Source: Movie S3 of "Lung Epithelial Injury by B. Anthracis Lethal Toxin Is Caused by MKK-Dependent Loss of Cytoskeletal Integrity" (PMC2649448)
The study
The authors treat cultured human airway epithelial cells with lethal toxin, a protease that cleaves most MAP kinase kinases (MKKs), or with chemical inhibitors of the MKK/MAPK pathways, and examine cell shape, cytoskeleton, barrier function and cell behaviour.

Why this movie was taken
It is the untreated control in a set of live movies that also covers toxin-treated and inhibitor-treated cells. The cells are primary normal human bronchial epithelial (NHBE) cells on collagen-coated coverslips, grown for two days and starved before imaging. Medium containing growth factors was added to the whole dish just before filming, so there is no directional source. Single-panel bright field, 20× objective, no fluorescent marker; grey levels do not report any particular protein. One image every 30 s for 40 min (81 frames); the printed number runs from 00 to 40, consistent with minutes. Scale bar 20 µm.

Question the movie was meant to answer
How do the shape, edge and position of untreated cells behave over time after growth factor addition?

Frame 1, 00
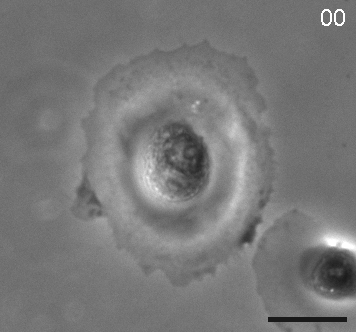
Two bronchial epithelial cells sit on collagen without a monolayer around them, so their edges are free to move. In such cells generally, integrins grip the collagen while Arp2/3-branched actin pushes the membrane out as a thin lamellipodium; myosin II pulls the edge back and hauls the body along. Growth factor receptors such as EGFR feed this machinery through Rac, PI3K and the MKK/MAPK pathways that lethal toxin cuts. With growth factor everywhere in the dish, any front must come from the cell's own symmetry breaking, and this untreated control shows what intact MKK signalling allows.

At the start the central cell is well spread but has no obvious front: a thin lamella surrounds the thick, granular cell body and nucleus on all sides, making a cell roughly 50 by 60 µm. Its margin is scalloped into small points, probably adhesions or short actin bundles holding the edge between retracting arcs. Dense patches on two flanks are thicker edge, perhaps ruffles folding up or membrane being pulled in; one still frame cannot separate these. The neighbour already looks more polarised, with a broad, smooth-edged lamella extending toward the central cell and its body set behind, although part of it is out of view. A narrow gap still separates the two.

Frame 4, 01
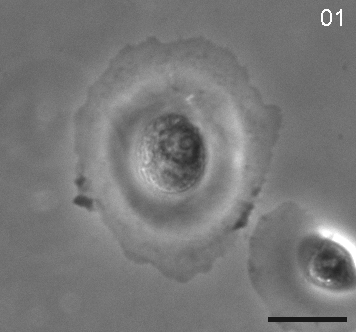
The central cell is switching its margin from a held, scalloped edge to active protrusion, though only in some sectors. On the flank just above the side facing the neighbour, it pushes out a blunt, thin lobe reaching about 3-4 µm past the old edge within about a minute. That speed fits a local burst of actin assembly, probably Rac- and Arp2/3-driven. Elsewhere, much of the rim advances by about a micrometre and many small points disappear, as if new lamella fills the arcs between them.

The two dense flanks behave oppositely. The triangular flap on the far side collapses into compact clumps, and the patch facing the neighbour narrows and draws inward. This favours folding or retracting membrane over forward ruffling, probably with actomyosin pulling.

Once slight stage drift is allowed for, neither cell body has clearly travelled, and the neighbour keeps its broad lamella. With growth factor on all sides, this patchiness probably reflects internal differences in adhesion or signalling, not yet a stable front.

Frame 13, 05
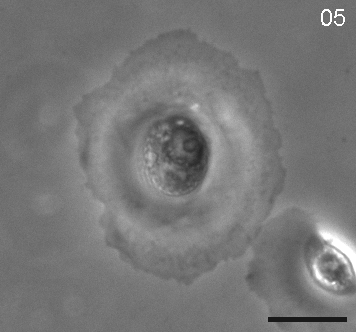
The central cell is still spreading, and mostly on the flank facing the neighbour, which gains about 3 µm while other sectors gain 1-3 µm or retract; the area it covers rises by about 5%. The lobe noted at clock 01 did not stay put: its bulging edge moved some 10-15 µm along the flank toward the neighbour by about clock 02. Lateral waves of actin assembly are a likely cause, known in other spreading cells. The dense patch beyond it faded as fresh lamella filled in, and the two cells' margins met at about clock 03-04. They stay touching at clock 05 without visible recoil. Whether they overlap or begin cadherin adhesion cannot be seen.

On the far flank, the clumps draw inward by about 3 µm and vanish, and new lamella soon pushes out beside them, so retracted sectors can protrude again. A narrow stretch at the top gains nearly 3 µm, whereas the margin directly opposite the neighbour hardly changes. The nucleus stays put, so this is spreading without net migration.

The neighbour's body becomes more compact, perhaps through contraction, while its lamella largely holds its ground.

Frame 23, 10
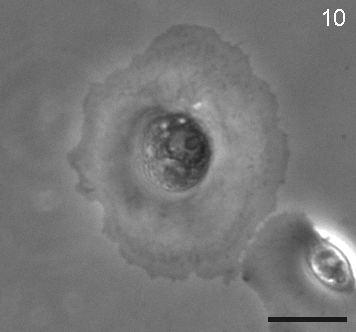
The central cell is spreading more slowly, adding about 4% to its area, and now mostly cycles its margin, with sectors pushing out and being pulled back within a minute or two while the nucleus barely moves. The far upper corner withdraws about 2 µm as a lobe of similar size grows lower on that flank, a notch opens just below the lobe, and the top margin pushes out about 2 µm. Probably branched actin growth is only slightly ahead of myosin pull overall, with local adhesion deciding which wins; no lasting front has formed.

The two cells keep extending their contact. The central cell's lobe beside the neighbour advances by clock 06, withdraws by 08, then returns and lies along the neighbour's flank, nearly doubling the shared border to roughly 15 µm. A dense spot on that border at clock 06-08 disappears, and a bright, beaded seam appears by clock 10. Such beading could mean small gaps between early cadherin contacts, or only a step in edge height; bright field cannot tell. Neither cell recoils, and the neighbour's free edge beside the contact becomes a smooth arc, perhaps under tension.

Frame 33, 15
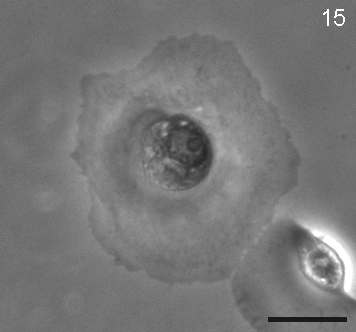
The neighbour has begun to move: its body shifts nearly 2 µm toward the contact, creeping throughout the interval and a little faster toward its end, while its outer shoulder withdraws. From about clock 13 its free edge beside the contact develops dense spots as it pushes out, gaining up to roughly 7 µm by clock 15. Here the density accompanies advance, so it is probably true ruffling; the smooth, possibly tense arc suggested at clock 10 was only a pause.

The shared border stays intact and lengthens modestly, to about 19 µm. Its beaded seam blurs with passing dark spots, then returns straighter, as if the overlapping edges are still remodelling before any firm junction.

The central cell redistributes its margin around a still nucleus. It fills the far-flank notch with 3-4 µm of new lamella and pushes out beside the contact, but pulls back about 2 µm at the top and on the upper flank nearer the neighbour. Between the far upper corner and the top, the margin has become a shallow concave arc that is not pushed out again, so this stretch has probably stopped cycling; such arcs are probably contractile edge strung between adhesions. The cell is changing shape without travelling.

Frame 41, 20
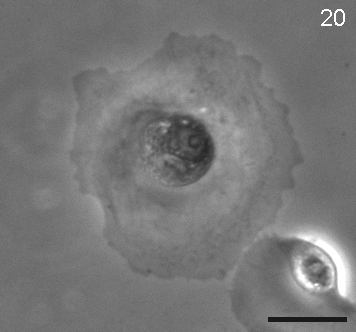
The neighbour is drawing in its outer shoulder and rounding up, so the contact is being peeled from one end. Its upper corner withdraws about 5 µm and the body shifts about 3 µm, first toward the contact, then after clock 18 more along it toward the free edge. The ruffles there gain only about a micrometre before smoothing away by clock 19, so contraction now probably outpaces protrusion. This could be trailing-edge release as the cell turns, or early contact inhibition.

The shared border shortens to roughly 14-15 µm and bows into the central cell's side, yet the beaded seam persists. The contact tolerates being reshaped, although that does not prove mature junctions.

The central cell still trades sectors around a still nucleus. A lobe spreads up the flank nearer the neighbour around clock 16-17, restoring about 3 µm of what was lost there, and the far upper corner extends about 2 µm. The lower far flank meanwhile snaps back about 4 µm into a concave arc, undoing most of its recent gain, probably after local adhesions gave way.

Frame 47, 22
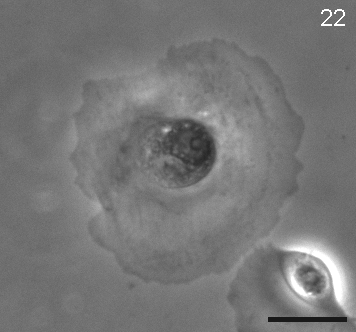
The central cell reopens protrusion on two sectors while the neighbour keeps pulling away and their contact shrinks. The upper flank nearer the neighbour trades its scallops for a smooth arc around clock 21, gaining about 3 µm; the fullest part of the bulge then sits farther down the flank, consistent with another lateral wave of actin assembly. The collapsed lower far flank pushes out a new lobe of about 3-4 µm, again showing that retraction leaves a sector able to protrude.

The upper margin does not recover in this way. The stretch between the two upper corners, already concave since about clock 12, sinks about another 2 µm from clock 21 and becomes a shallow cleft, and both corners give ground with it. Sustained local contraction or weak adhesion there is probable, and it makes this the first sector to retract lastingly. The middle of the far flank bulges briefly before falling back, and the nucleus stays nearly still.

The neighbour's body shifts about 2 µm along and away from the contact, and the shared border straightens and shortens to about 11-12 µm. Its upper corner is drawn into a point while the body recedes, suggesting that cell-cell or collagen adhesions there resist contraction. The seam looks brighter, perhaps from reduced overlap or a small gap, but the cells do not clearly separate.

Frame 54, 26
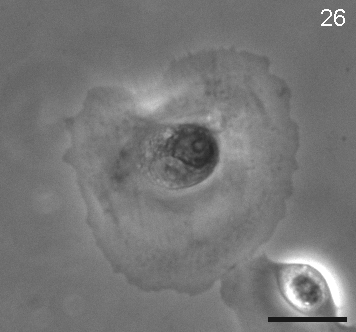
The central cell turns its shallow upper dip into a real cleft: the margin between the upper corners retreats about 3-4 µm and does not come forward again, perhaps through local actomyosin contraction. It also withdraws about 2-3 µm at the top and about 1 µm on part of the flank nearer the neighbour, while it fills its far-flank notch with lamella and gains 2-3 µm below. Sustained loss on one side and gain on the other hints at asymmetry, yet the nucleus moves well under 1 µm.

The neighbour now couples front and rear: its upper corner and body shift about 2-3 µm along and away from the contact, while its free edge beside the central cell gains about 2 µm, with dense ruffles around clock 24-25 that smooth by 26. This favours turning with rear release over simple contact inhibition. The toothed upper corner resolves into a single point, probably as small adhesions let go.

The shared border holds at about 11-13 µm while sliding with the neighbour. Its bright seam dims by clock 26, so the gap or lost overlap suspected at clock 22 was transient; the margins are probably overlapping again.

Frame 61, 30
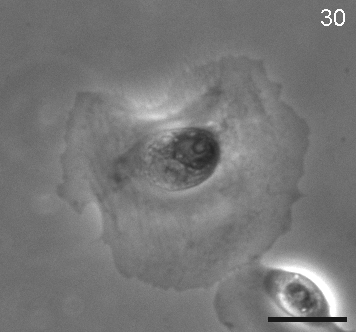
The central cell is deepening the asymmetry hinted at by clock 26. Its upper cleft widens from about clock 28 into a broad concave arc that brings the margin almost against the cell body, probably because actomyosin pulls on an edge still anchored at the corners. Fine parallel streaks appear along the retreating upper margin from about clock 28; they are probably retraction fibres, thin membrane tethers left at old adhesions as the edge withdraws. The far corner advances about 3 µm, while the other corner loses about 2 µm. The lower far flank collapses again around clock 27-28, opening a roughly 3 µm notch beneath a surviving lobe. The nucleus still has not followed, moving less than half a micrometre, so this cleft is only a candidate rear.

The flank toward the neighbour pushes out smoothly, gaining about 3 µm by clock 27. Farther down, it then stalls and partly withdraws as dense spots and small spikes appear, so these probably mark membrane folding back where protrusion fails.

The neighbour keeps turning: its free edge gains 2-4 µm as its outer shoulder withdraws and its body elongates and shifts about 2-3 µm. The contact holds at about 12-13 µm despite passing dense beads.

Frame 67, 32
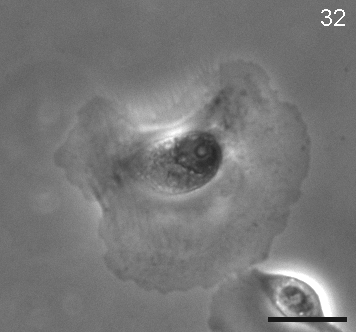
The central cell is making its candidate rear more convincing: the cleft margin retracts another 2-3 µm until it lies against the cell body, and from about clock 30 the nucleus creeps steadily away from it, covering about 1.4 µm at nearly half a micrometre per minute. That is the first sign that the nucleus follows the asymmetry, though it is small. The streaks now span the vacated strip between the old edge and the body, as expected of retraction fibres that stay attached while the margin leaves. The two arms flanking the cleft narrow and thicken; the far corner draws in about 3 µm and dense material gathers at the base of the other arm. Actomyosin is probably pulling on an edge still held at the corners, which begin to yield.

The lower far flank loses its surviving lobe by about clock 31, turning the notch into a shallow, taut arc, while lamella extends about 2 µm both above and below it. Toward the neighbour, spikes and dense spots peak around clock 30-31, then smooth as that margin slips back about 1 µm.

The neighbour keeps turning, its body moving another 1-2 µm while its free edge advances and its outer shoulder withdraws about 2 µm. The contact slides with it, slightly shortened to about 11 µm.

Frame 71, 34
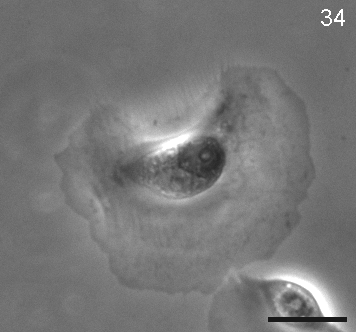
The central cell now moves as a unit: its nucleus and body shift about 1.5 µm away from the cleft and quicken to about 0.7 µm per minute, so the candidate rear is starting to work as a real one. The body tapers toward the far arm and its cleft side looks thicker and steeper, while both arm tips withdraw about 2 µm. Retraction fibres still cross the widened cleft, so they remain anchored to collagen where the edge passed.

The opposite rim protrudes broadly. On the lower far flank, new lobes grow above and below the taut arc, then merge across it by clock 34, leaving a ridge near the old edge and a gain of about 4-5 µm. The notch beside the other arm fills within about half a minute, and the flank toward the neighbour gains about 2 µm. This probably pairs rear actomyosin with actin assembly elsewhere, although 1.5 µm is not yet sustained migration.

The neighbour's body moves a further 1-1.5 µm away and its corner slides inward, peeling the contact to about 8 µm without full separation.

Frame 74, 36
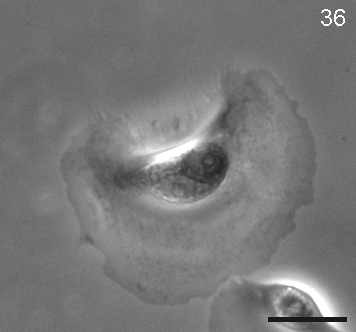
The central cell keeps advancing as a unit and speeds up: its nucleus moves about another 1.4 µm away from the cleft, now at nearly 1 µm per minute, strengthening the case for a working rear. The cleft margin follows the body at similar speed, and both arms withdraw, the far one by about 2-3 µm. Small dense spots now lie among the streaks in the vacated area, probably membrane left at old adhesions and along retraction fibres. This fits rear actomyosin contraction with adhesion release, although the movement is still brief.

The opposite rim serves as a broad front, gaining up to about 3 µm before nearly stalling along much of its length in the last half minute. A dense tooth forms beside it and is then enclosed by fresh lamella, so local failure does not stop the front. The flanks still trade sectors, with lobes and notches side by side toward the neighbour, so polarity is incomplete.

The neighbour's corner slides inward 1-2 µm, but the contact holds at roughly 8 µm; the central cell's advance probably offsets further peeling.

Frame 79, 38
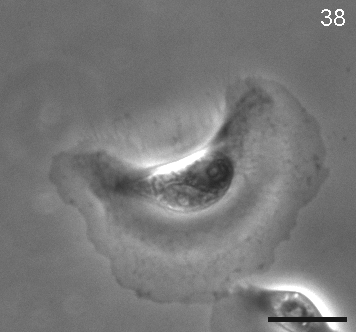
The central cell now moves its body faster than its front: the nucleus shifts about 2.6 µm away from the cleft at a steady 1 µm per minute, without a sudden jump, while the leading rim stalls and in places slips back slightly. The lamella ahead of the nucleus therefore shortens from about 26 to 23 µm. Rear and body contraction probably supplies this movement, drawing the nucleus into lamella built earlier. A dense tooth at the front comes and goes without any gain, probably a small fold where protrusion fails.

The arms sharpen the crescent. Both lose their rear margins and thicken, yet the far arm's tip pushes outward about 3 µm, and the upper flank on the neighbour's side gains 2-3 µm as the lobe below it retracts. Protrusion now favours the sides. One spot in the cleft trails the cell, so not all that material was left fixed to collagen; some is probably tethered.

The neighbour's body recedes about 1.5 µm and its corner frays into bright beads, but contact persists.

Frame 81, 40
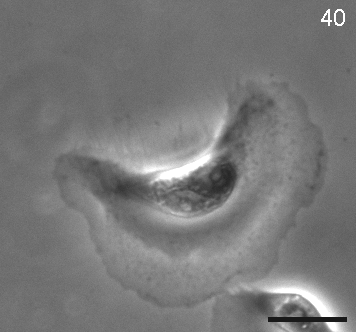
The central cell ends the movie still travelling: its nucleus and cleft margin move smoothly another 1.2 µm or so away from the rear, its fastest pace so far at just over 1 µm per minute. The leading rim turns toothed, then smooths and gains nearly 1 µm in places while other parts hold or slip, so on average the front still lags and the lamella ahead keeps shortening a little. On the lower far flank, new lamella fills a step by about 2-2.5 µm, while the far arm's tip gives back about 1 µm. The outer margin toward the neighbour stays scalloped, its dense spots joining into ridges without gain, probably folds where protrusion stalls. The neighbour barely moves, and its beaded corner remains in contact.

Over 40 minutes, this untreated cell spread, cycled its edge, broke symmetry rear-first and moved its body roughly 8 µm after clock 30. Uniform growth factor thus did not prevent polarity; whether this requires MKK signalling needs the treated movies.

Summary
These bronchial epithelial cells probably move by balancing actin-driven lamella growth against myosin pull and adhesion release, although none of these molecules is labelled. The central cell began spread and unpolarised (00). It pushed out in sectors from 01, one lobe running along the margin, and met its neighbour at 03-04. Spreading was fastest in the first 5 minutes and then slowed, adding about a fifth to its area by about 24, while sectors advanced and withdrew around a nearly still nucleus.

One sector stopped cycling early. The upper margin became concave at about 10-12 and did not push out again, formed a shallow cleft from 21-22, and became a broad concave arc by 30. The nucleus then crept away from it from about 30, quickening from roughly 0.5 to just over 1 µm per minute and covering about 8 µm by 40. The opposite rim kept a broad lamella, leaving a crescent-shaped cell. The rear retracted far more than the front gained, so the late cell covers about a fifth less collagen than at its widest.

The neighbour, more polarised from the start, began moving before the central cell: from about 10 its body travelled about 15 µm, turning as it went. The contact lengthened to about 19 µm (15), then shrank to about 8 µm (34) without clear separation.

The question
Untreated cells keep a thin, continually remodelled edge, change shape and can move their bodies. In the central cell, 00-26 show sectors protruding and retracting within minutes with little net travel; 21-34 show the change from rounded to crescent; 30-40 show the nucleus advancing behind a broad front. The neighbour moves its body through most of the movie. The movie answers this clearly for one whole cell, and partly for untreated cells in general, because the neighbour is cropped and only two cells appear. The central cell migrates only in the last 10 minutes, so its persistence is unknown. Another untreated cell filmed for two hours in the same study also spreads into a rounder shape, then withdraws one side and travels as a crescent, so this sequence is not unique. Without a pre-stimulation sequence, the movie cannot show that growth factor caused these changes; without the treated movies, it cannot show that they need MKK signalling.

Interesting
Polarity appeared rear-first: one stretch of margin stopped re-extending nearly 20 minutes before the nucleus moved, while the rim elsewhere still fluctuated. Local contractility, probably RhoA/myosin II, may choose the axis. In fish keratocytes, the rear lamellipodium collapses as a round cell starts to move, and blocking myosin makes spontaneous starts rarer (PMC5206284). The order is clear here; the mechanism is a guess. Myosin and RhoA reporters, with local ROCK inhibition or myosin activation, would test it.

The rear formed roughly opposite the neighbour, and contact did not make either cell recoil. This is the reverse of contact inhibition of locomotion, in which cells turn away; in neural crest cells, E-cadherin suppresses that response (PMC4552721). Contact may bias polarity through cadherins here too. Confidence is low with one pair, since chance could give the same axis. Comparing many single and paired cells, with and without E-cadherin blocking, would test it.

Fine streaks appeared at the retreating margin from about 28, and small spots joined them in the vacated cleft from about 34. They are probably retraction fibres and adhesion remnants, possibly carrying migrasome-like vesicles. I am fairly confident of fibres, but not of vesicles. Membrane dye, integrin and tetraspanin-4 imaging, plus electron microscopy, would distinguish them.

